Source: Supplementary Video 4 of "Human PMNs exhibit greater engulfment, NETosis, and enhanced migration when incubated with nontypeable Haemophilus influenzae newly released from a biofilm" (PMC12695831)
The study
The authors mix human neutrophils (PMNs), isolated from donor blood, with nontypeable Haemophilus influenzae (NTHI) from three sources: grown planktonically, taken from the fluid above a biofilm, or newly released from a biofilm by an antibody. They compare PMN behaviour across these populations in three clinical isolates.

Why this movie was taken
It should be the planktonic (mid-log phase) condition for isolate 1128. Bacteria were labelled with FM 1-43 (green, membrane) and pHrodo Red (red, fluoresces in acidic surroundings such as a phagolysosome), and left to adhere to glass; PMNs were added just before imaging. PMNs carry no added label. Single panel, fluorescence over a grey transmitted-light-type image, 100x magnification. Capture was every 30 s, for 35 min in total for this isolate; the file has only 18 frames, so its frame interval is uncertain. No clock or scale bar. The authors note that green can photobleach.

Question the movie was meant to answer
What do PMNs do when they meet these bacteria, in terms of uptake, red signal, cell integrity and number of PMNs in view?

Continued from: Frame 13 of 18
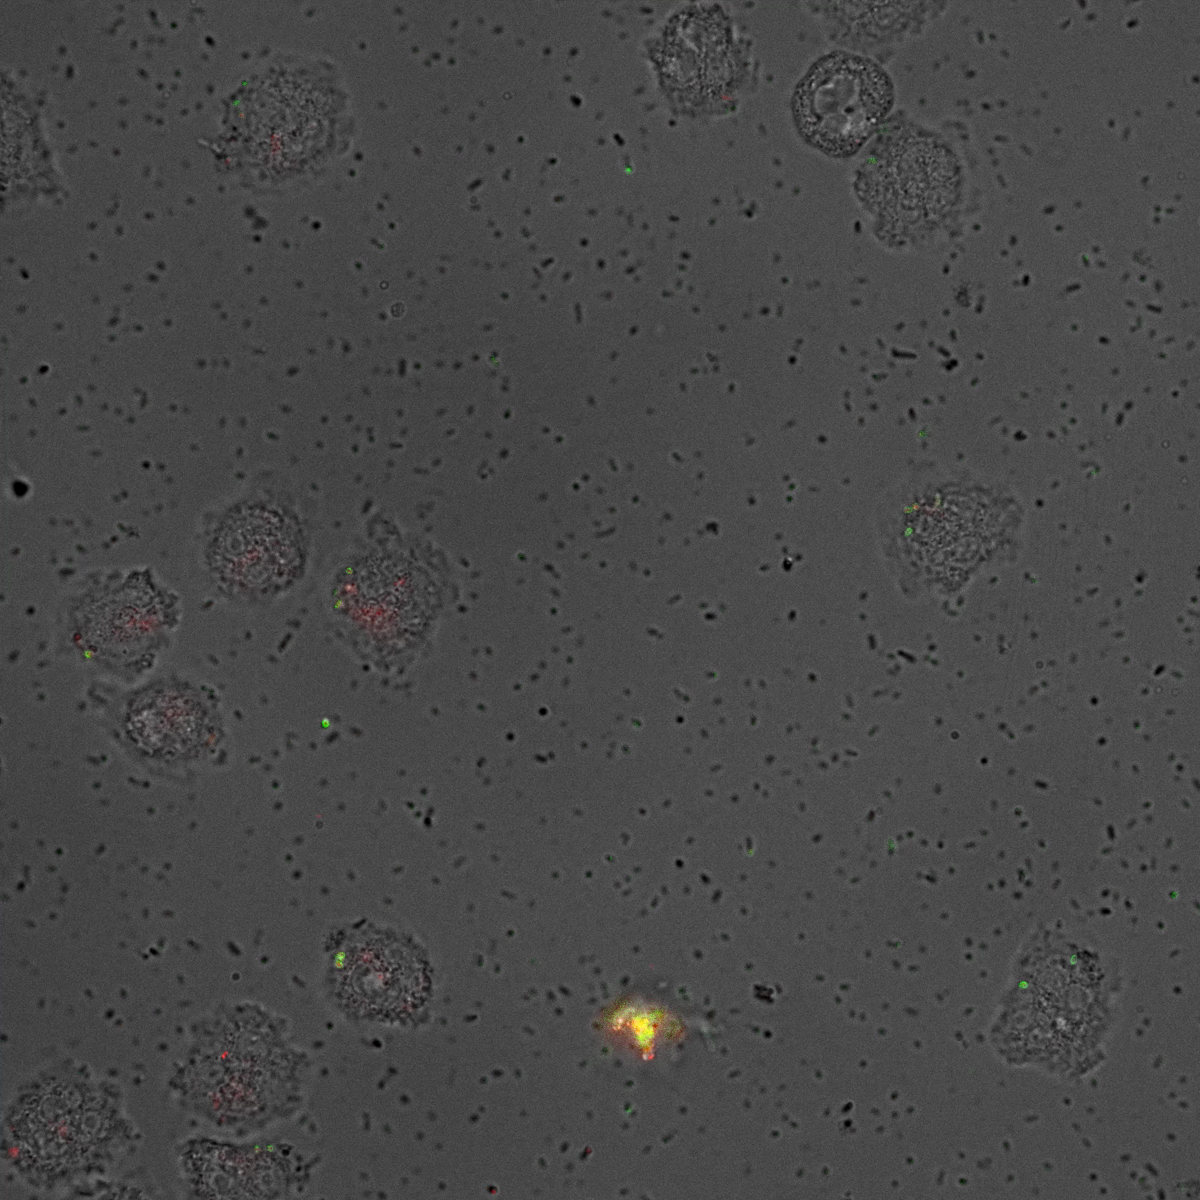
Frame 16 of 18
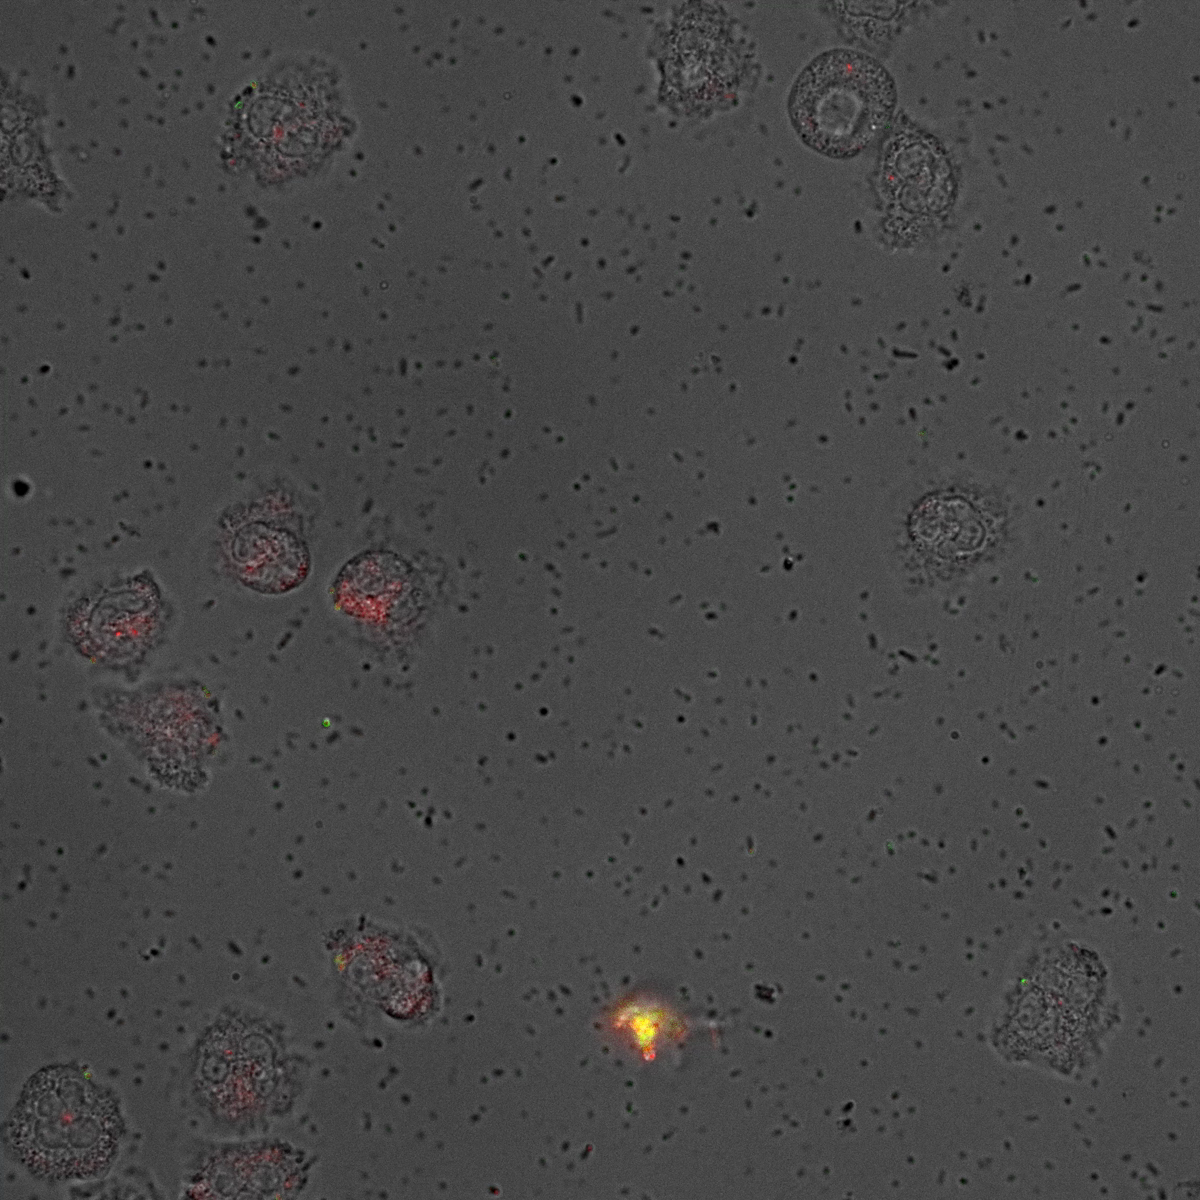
The neutrophils' pHrodo load keeps growing, although clearance of the lawn remains minimal. In the brightest cell, signal strengthens frame by frame, more than doubling overall, and packs into one zone as the cell pulls its spread body into a compact dome, leaving a thin granular skirt. Contraction alone could concentrate existing spots, but signal also rises in its neighbours and the lower cell, favouring continued acidification or dye build-up in granules.

The lower neutrophil elongates and gains dispersed pHrodo. Its marginal rods stay at the edge, and their FM 1-43 then fades, leaving weak pHrodo. The isolated neutrophil loses most of both signals before it contracts into a dome, perhaps through bleaching, digestion or a focus change.

The nuclei are also changing shape. In the smooth-margined neutrophil near the top, the linked lobes draw together into one rounded contour, while the lower-left corner cell rounds up around four distinct lobes that now abut. In other work, lobes merge as chromatin starts to swell before NET release (PMC6138659), but without a DNA label that link is speculation. About sixteen neutrophils remain, with no visible rupture.

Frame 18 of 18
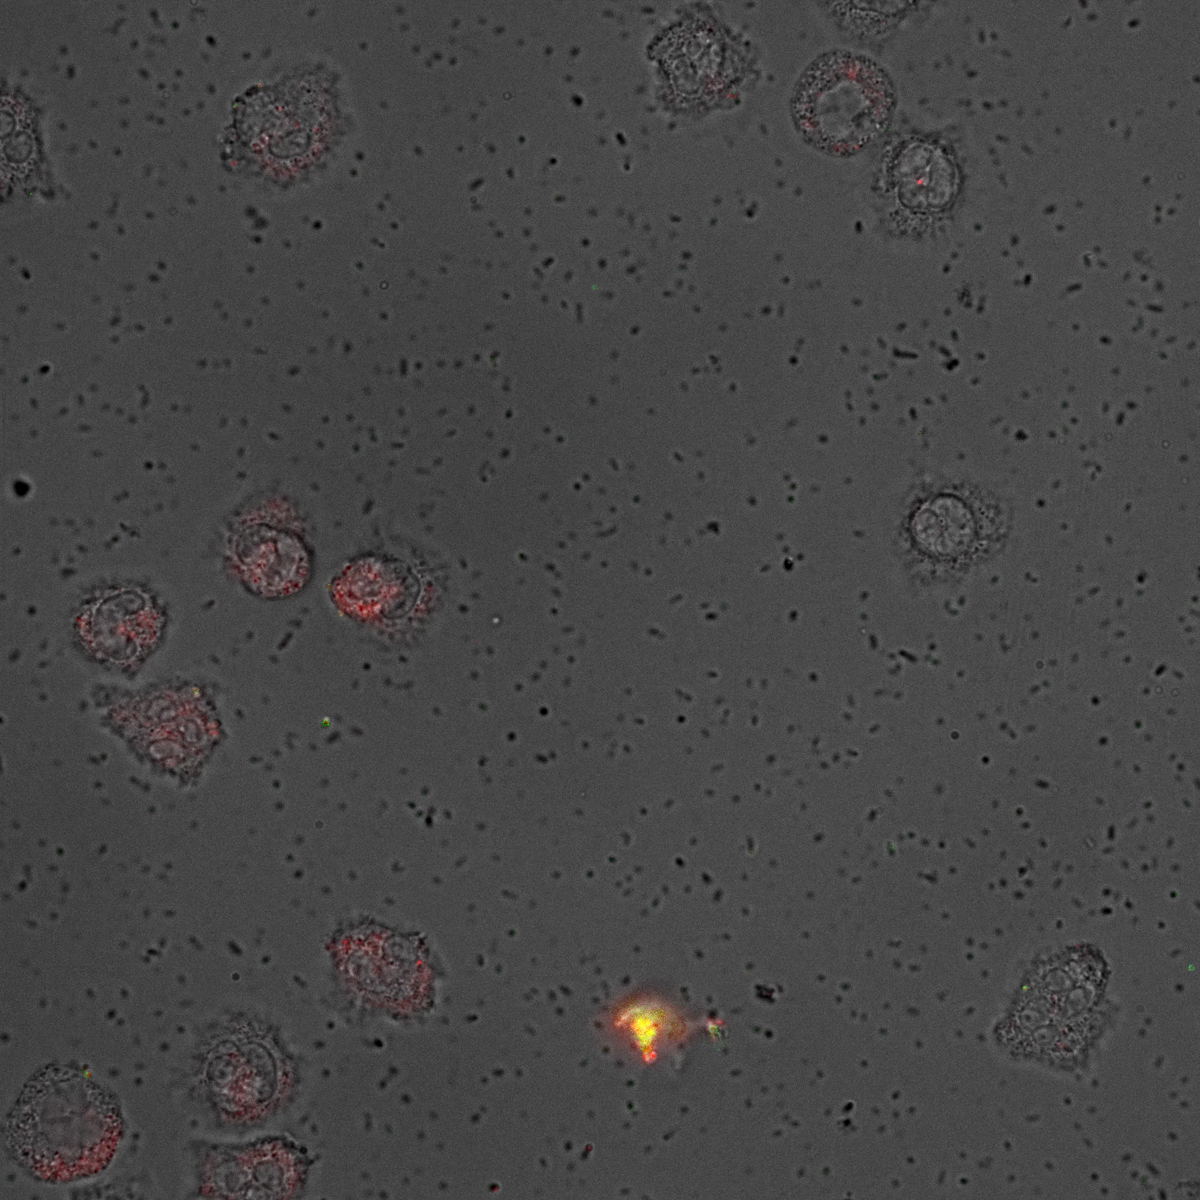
The neutrophils end the movie with pHrodo still rising and, in at least one, the nucleus apparently losing its boundaries. The lower-left corner cell shows this best: its four outlined lobes give way to one large, faint, homogeneous central area, while granules crowd the rim and pHrodo there climbs about tenfold in the last interval. Chromatin swelling after breakdown of the nuclear envelope would look like this, as in early NET formation elsewhere (PMC6138659), but a focus change or vacuole remains possible. The smooth-margined cell near the top keeps its single nuclear contour, now fainter. Neither cell visibly ruptures or releases DNA.

Most other loaded neutrophils also gain pHrodo. In the brightest cell, it spreads from a crescent to surround a rounded contour. The lower neutrophil loosens its elongated, two-part body into a broader sheet, so its contraction was reversible, while its marginal bacterial signal fades. The isolated neutrophil has contracted into a smooth dome in which lobes can still be seen, so its roundness is not evidence of nuclear rounding.

The extracellular mass keeps gaining pHrodo, and its thread persists. About sixteen neutrophils remain above a largely uncleared lawn: gradual probable acidification, but limited uptake.

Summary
Neutrophils kill bacteria by adhering, wrapping membrane around them and fusing the phagosome with granules. Times are approximate: about 2 min per frame if 18 frames span the full 35 min. About five compact neutrophils were near the glass in frame 1 and about twelve by frame 2 (~2 min). By frame 4 (~6 min) about sixteen were present, most spread into thin granular sheets, probably through integrin adhesion and actin growth. They then ruffled in place and barely migrated. FM 1-43-labelled rods gathered inside or at the margins of several cells. Weak internal pHrodo spots appeared by frame 7 (~12 min), strengthened in a few cells by frame 10 (~18 min), multiplied across most central-left and lower-left cells by frame 13 (~25 min), and kept rising to the end (~35 min). From about frame 10 many cells contracted, some reversibly, and nuclear lobes became visible. In one cell near the top the lobes merged by frames 15–16 (~30 min); in the lower-left corner cell their outlines vanished at frames 17–18. Most free bacteria lost label but stayed as dark rods.

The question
The movie answers it partly. Uptake looks limited: a few labelled rods sit within neutrophil outlines (frames 4–13), but rods trapped beneath a cell cannot be excluded, and unlabelled rods cannot be followed inside. pHrodo signal clearly rises in most neutrophils (frames 10–18), unevenly, while scattered free bacteria lose theirs. This is consistent with acidification, but dye transferred into granules could contribute: an extracellular mass also brightens, and human neutrophil phagosomes holding Candida stayed alkaline for up to 30 min in other work (PMC6405516). Outlines stay continuous, with no visible rupture, but nuclear changes in two cells suggest that not all are unharmed, and no death or DNA marker was used. Neutrophil number rises from about five to sixteen by frame 4, then plateaus; settling probably explains much of this. Comparison with other bacterial populations needs the other movies.

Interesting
1. The lower-left corner neutrophil loses its lobe outlines and forms one large homogeneous centre as pHrodo rises about tenfold at its rim (frames 16–18); the smooth-margined cell near the top merges its lobes earlier. This could be chromatin swelling before NET release, in which lobes merge, the nuclear envelope tears and the cell rounds up (PMC6138659), or a vacuole or focus effect. The shape change is clear in both; the cause is uncertain. The isolated neutrophil also looks round, but lobes remain inside it. Test with a live DNA dye, lamin and citrullinated histone staining and longer imaging.

2. Much pHrodo signal is in spots finer than a rod and often away from visible captured rods. This could mean digested bacteria, or free dye entering acidic granules. The pattern is fairly certain, the cause is not. Test with dye-only supernatant, cytochalasin D, bafilomycin and bacteria carrying a stable fluorescent protein.

3. An extracellular mass, FM 1-43-bright from frame 4, gains pHrodo signal more than twentyfold by the end with no intact neutrophil around it, and carries a flexing thread from about frame 11 (~21 min). It could be damaged cell membrane, a bacterial clump or DNA-rich debris that binds dye or holds acid. The gain is clear; identity is uncertain. Test with DNA and elastase stains, DNase and a second pH sensor.

